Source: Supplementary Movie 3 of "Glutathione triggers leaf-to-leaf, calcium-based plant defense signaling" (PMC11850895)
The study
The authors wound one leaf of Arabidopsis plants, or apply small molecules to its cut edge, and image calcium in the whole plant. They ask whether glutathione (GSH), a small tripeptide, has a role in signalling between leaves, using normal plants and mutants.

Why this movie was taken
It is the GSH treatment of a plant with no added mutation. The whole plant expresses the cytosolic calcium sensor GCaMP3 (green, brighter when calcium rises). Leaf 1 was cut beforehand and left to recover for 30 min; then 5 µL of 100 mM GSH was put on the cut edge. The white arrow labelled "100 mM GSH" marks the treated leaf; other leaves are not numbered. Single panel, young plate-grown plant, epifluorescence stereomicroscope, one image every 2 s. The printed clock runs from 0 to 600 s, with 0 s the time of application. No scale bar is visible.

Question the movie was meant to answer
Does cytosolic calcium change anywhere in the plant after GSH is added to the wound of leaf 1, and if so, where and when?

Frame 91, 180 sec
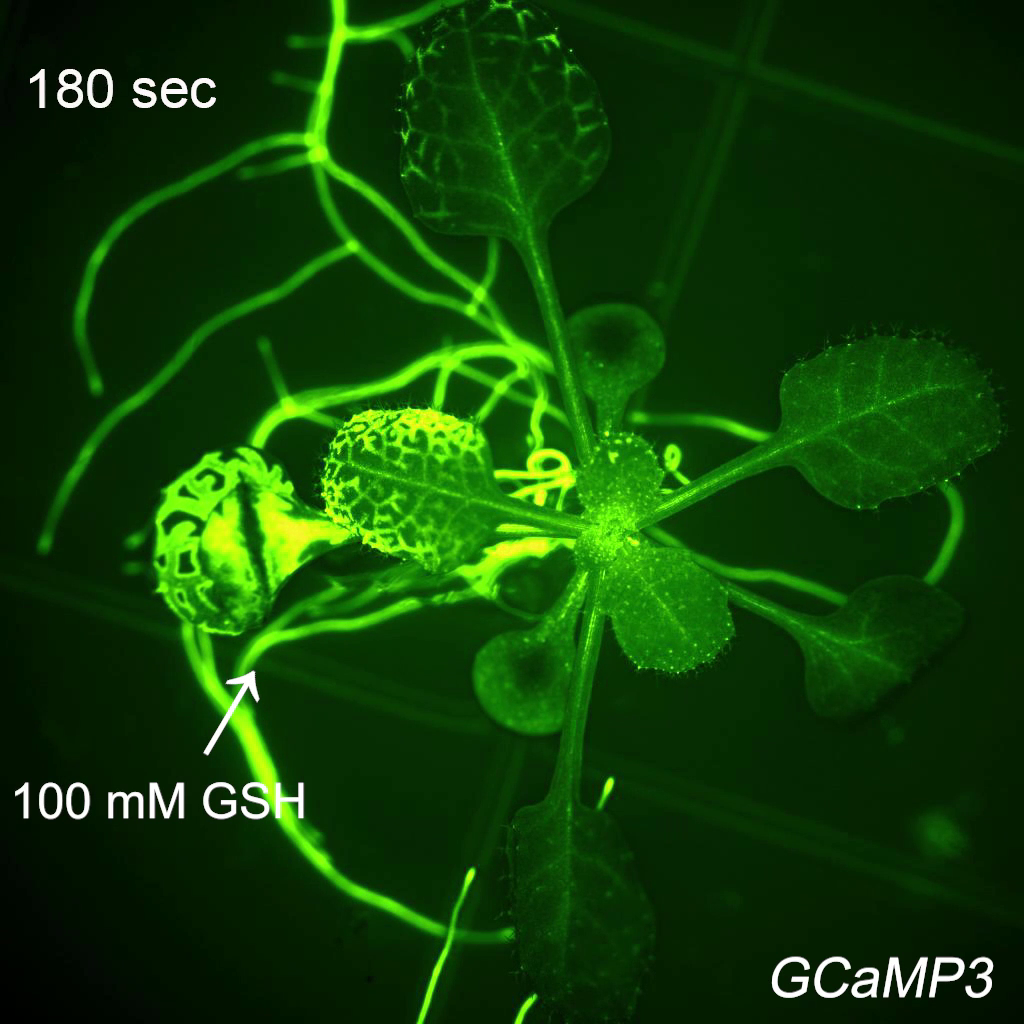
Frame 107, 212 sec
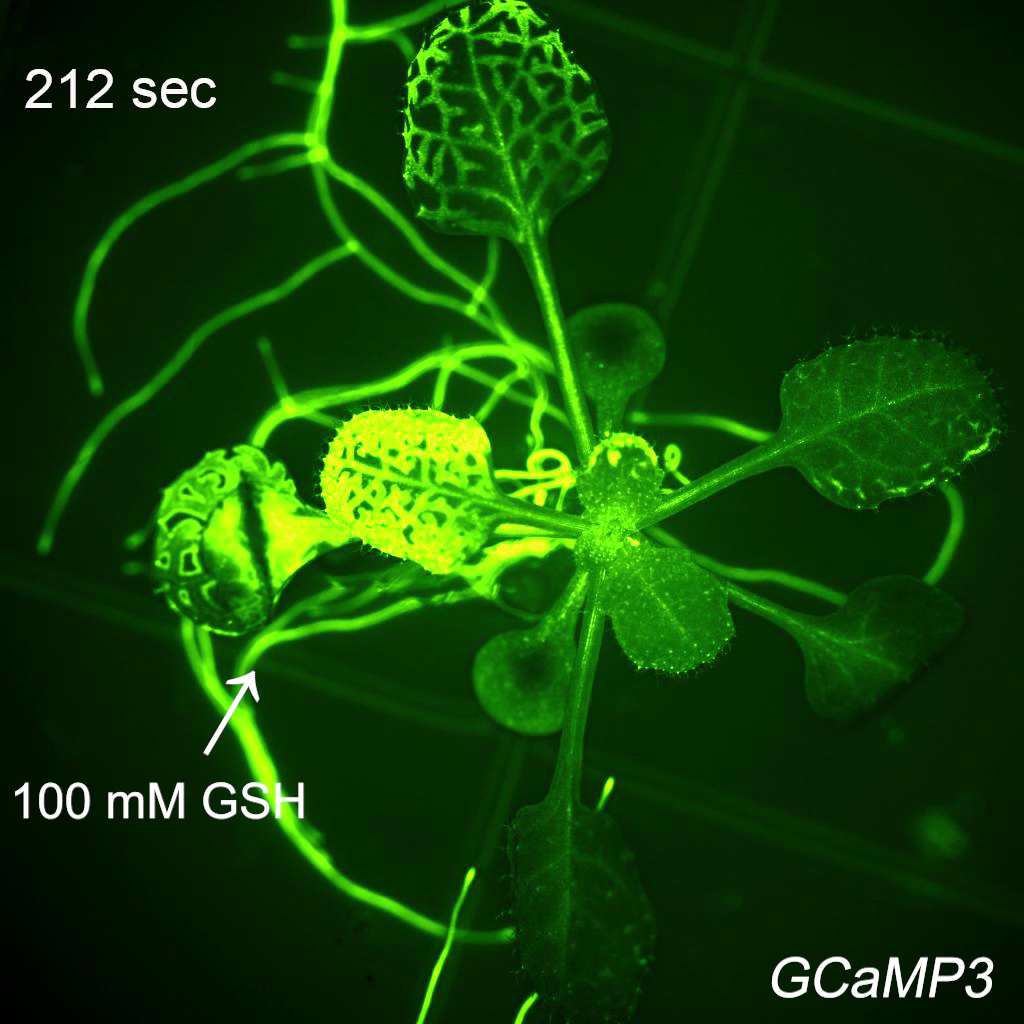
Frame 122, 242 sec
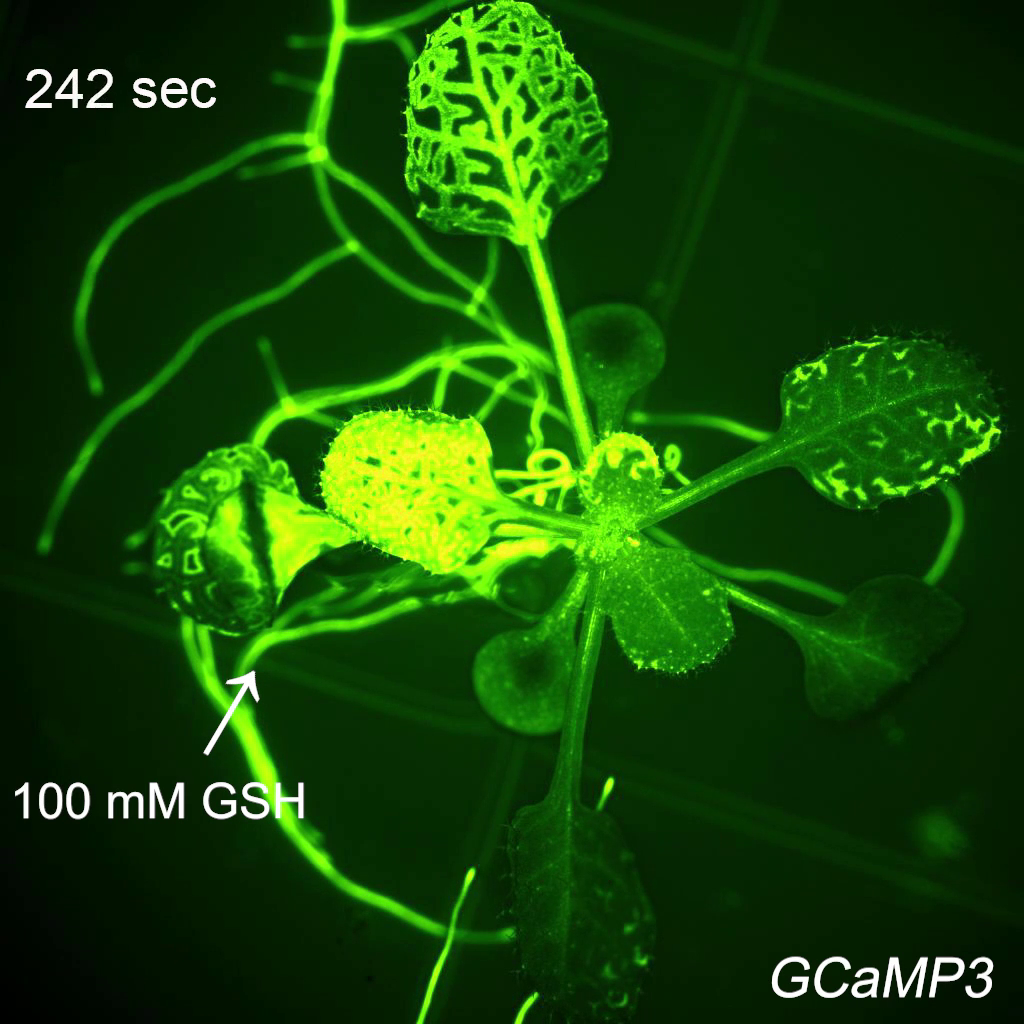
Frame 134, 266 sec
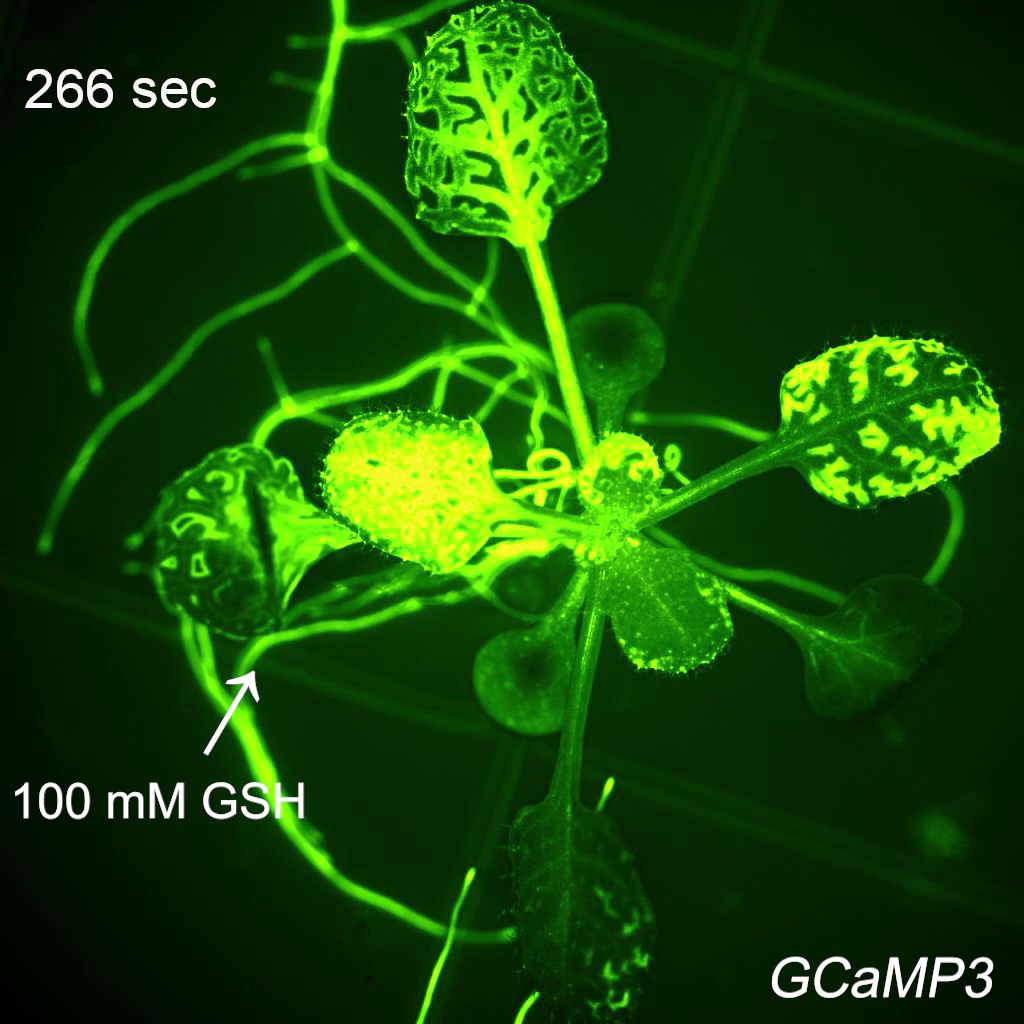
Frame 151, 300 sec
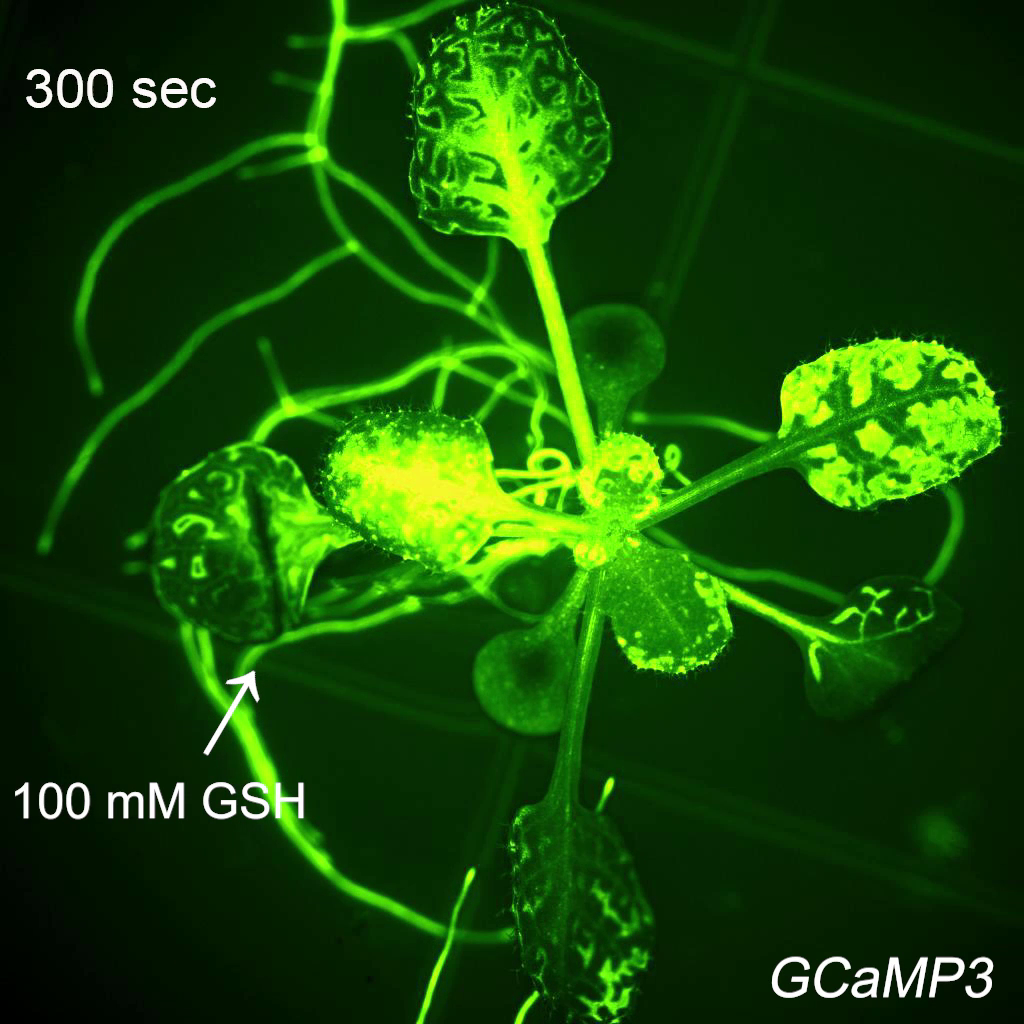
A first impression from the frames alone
Leaves may respond in spiral (n, n+5) pairs. The leaves are unnumbered, but their directions around the stem fit one spiral with steps of roughly 140 degrees if the rounded leaf opposite leaf 1 is leaf 2, the second responder leaf 3, the fourth leaf 4, the third leaf 5, the overlapping blade leaf 6, the half-grown leaf 7 and the tiny apical leaf 8. With this numbering the onset order is 6, then 3 and 8 almost together (about 164-172 s), then 5 and 4 (about 190-212 s), then 7 and the petiole of 2 close together (about 222-242 s). The treated leaf's n+5 partner is first, and 3/8 and 2/7 are also n+5 pairs. Established: leaves n and n+5 often share vascular connections in Arabidopsis. Inference: the signal enters one vascular sector at a time, and leaf 2, the near-opposite sister of leaf 1, is last because its sector is reached indirectly. Unexpectedly, leaf 3 (n+2) beats leaf 4 (n+3), so a simple contact-parastichy rule is not enough. The angles are eye estimates from the sheets and the numbering is provisional.

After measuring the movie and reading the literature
Leaves light up in order; spiral pairing doubtful
After glutathione is put on the oldest leaf, calcium rises in the other leaves one after another; leaf 6 was first in 2 of 2 plants and leaves 3 and 8 began close together in 2 of 2, but the blades of leaves 2 and 7 began together in 0 of 2, so a rule of spiral pairs is not shown.

What could not be tested comes first: there are no wild-type replicates of both spiral directions and no dye tracing, so vascular cause is inferred throughout. The one extra plant that can be timed is a mutant, and it counts against one of the two proposed pairs.

When glutathione is placed on the oldest leaf of this rosette, calcium rises in the other leaves one at a time. The first reader proposed that leaves five positions apart on the spiral respond as pairs.

The numbering is sound. Leaf angles fit one spiral with steps of 126-158 degrees, and the published figure labels leaves 3, 4 and 6 as guessed.

The order is real. By pixel counts at the 2-5% level, leaf 6 starts at 158-162 s, leaves 8 and 3 at 162-174 s, leaf 5 at 190-206 s, leaves 7 and 4 at 222-248 s, and the blade of leaf 2 at 264-276 s. Background is flat.

The pairing is weaker. Leaves 3 and 8 differ by 0-8 s up to half-rise, but peak 80 s apart. Leaf 7 matches leaf 4 better than leaf 2 at onset and peak, though not at half-maximum (18 s from leaf 2, 32 s from leaf 4). The early 2/7 match needs the petiole of leaf 2, part of which lies against leaf 7. Over 105 alternative pairings, p runs from 0.019 to 0.286, below 0.05 in 3 of 8 measures, uncorrected.

In the glr3.6 plant, after correcting brightness steps, leaf 6 starts at 200 s, leaves 3 and 8 at 232 and 236 s, leaves 4 and 2 at 276 and 278 s; leaf 7 hardly responds and leaf 5 is late. At the 20% level leaves 3 and 8 are 24 s apart. So leaf 6 first is 2 of 2, 3/8 onset 2 of 2, 2/7 blade onset 0 of 2. The glr3.3 movie has no comparable wave, and close-ups cannot test it.

The wounding table also speaks against a general rule: leaf 3 87.5% but leaf 8 18.8%; leaf 2 25% but leaf 7 none, although small leaves may be missed.

The paper states the n+5 rule, names leaves 3, 4 and 6, and plots only leaf 6. Recruitment of a responder's own n+5 partner is published for jasmonate (PMC6218591), and spill outside sectors too (PMC4399992).

I conclude: the known pattern, with graded, plant-dependent spread. The 3/8 coincidence is a small lead that neighbouring position could equally explain.

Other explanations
(1) Sector-by-sector entry making n+5 partners rise together: about 15%. For: 3/8 in 2 of 2 plants at onset; half-maximum 2/7 in the main movie 18 s; published n+5 links. Against: 2/7 blade onset 0 of 2; L7 barely responds in glr3.6 although L2 does; on wounding L3 responds in 87.5% but L8 in 18.8%, and L2 in 25% but L7 in 0% of 16 plants (small hidden leaves may be under-scored, and the stimulus differs). A direct strand joining only L3 and L8 is possible without a rosette-wide rule.
(2) Other causes, about 10% together: chance from choosing the pairing after seeing the order, or optical overlap. Overlap is plausible for L2 petiole/L7 but not for 3/8, where the rise appears as separate resolved spots.
(3) Neighbouring position: n+5 partners lie only about 17-30 degrees apart where measured, so any angular gradient gives them similar times. This is compatible with the best reading, not exclusive of it; against it as sole cause is L5 before L4 in the main movie.

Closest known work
Nearest: PMC6218591 (opened). After wounding leaf 8, jasmonates rise in connected leaves 5, 11, 13 and also in leaf 10, the n+5 of responder leaf 5; the authors propose third-order connections, and say calcium and electrical signals follow the parastichies. Same: a responder's own n+5 partner is recruited. Differs: hormone at 1 h, wounding, older rosette, no onset times. What would be left as new is only the near-simultaneous calcium onset of leaves 3 and 8 after GSH in two plants. PMC4399992 (opened): induced defences follow orthostichies and also spill outside them. PMC11850895 (source, opened): n+5 rule and leaf 6 as target. PMC9586480 (opened, term search only): bulk-flow calcium waves; no leaf-order passage found. PMC12411437 (opened): systemic wound calcium wave; no partner timing in passages read. Mousavi 2013, Kiep 2015, Nguyen 2018: known only as citations, not opened.

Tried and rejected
Whole-blade mean with a fixed threshold: misleading for L7 (210 s) and cotyledons because of slow drift and glow. Raw timing of Movie 5: rejected, brightness steps gave false onsets at 56 and 168 s (its shuffle values, mostly 0.14-0.89 with 0.029 at half-maximum, are therefore not used). Normalising to cotyledons and agar is imperfect: cotyledons brighten late, so late L5/L7 rises are underestimated, and the L5 half-maximum there (294 s) comes from a nearly flat trace. The shuffle could not be repeated there because L7 lacks an onset. Angle from leaf 1 as sole predictor: only moderate. Petiole-versus-blade matching for 2/7: inconsistent across leaves.

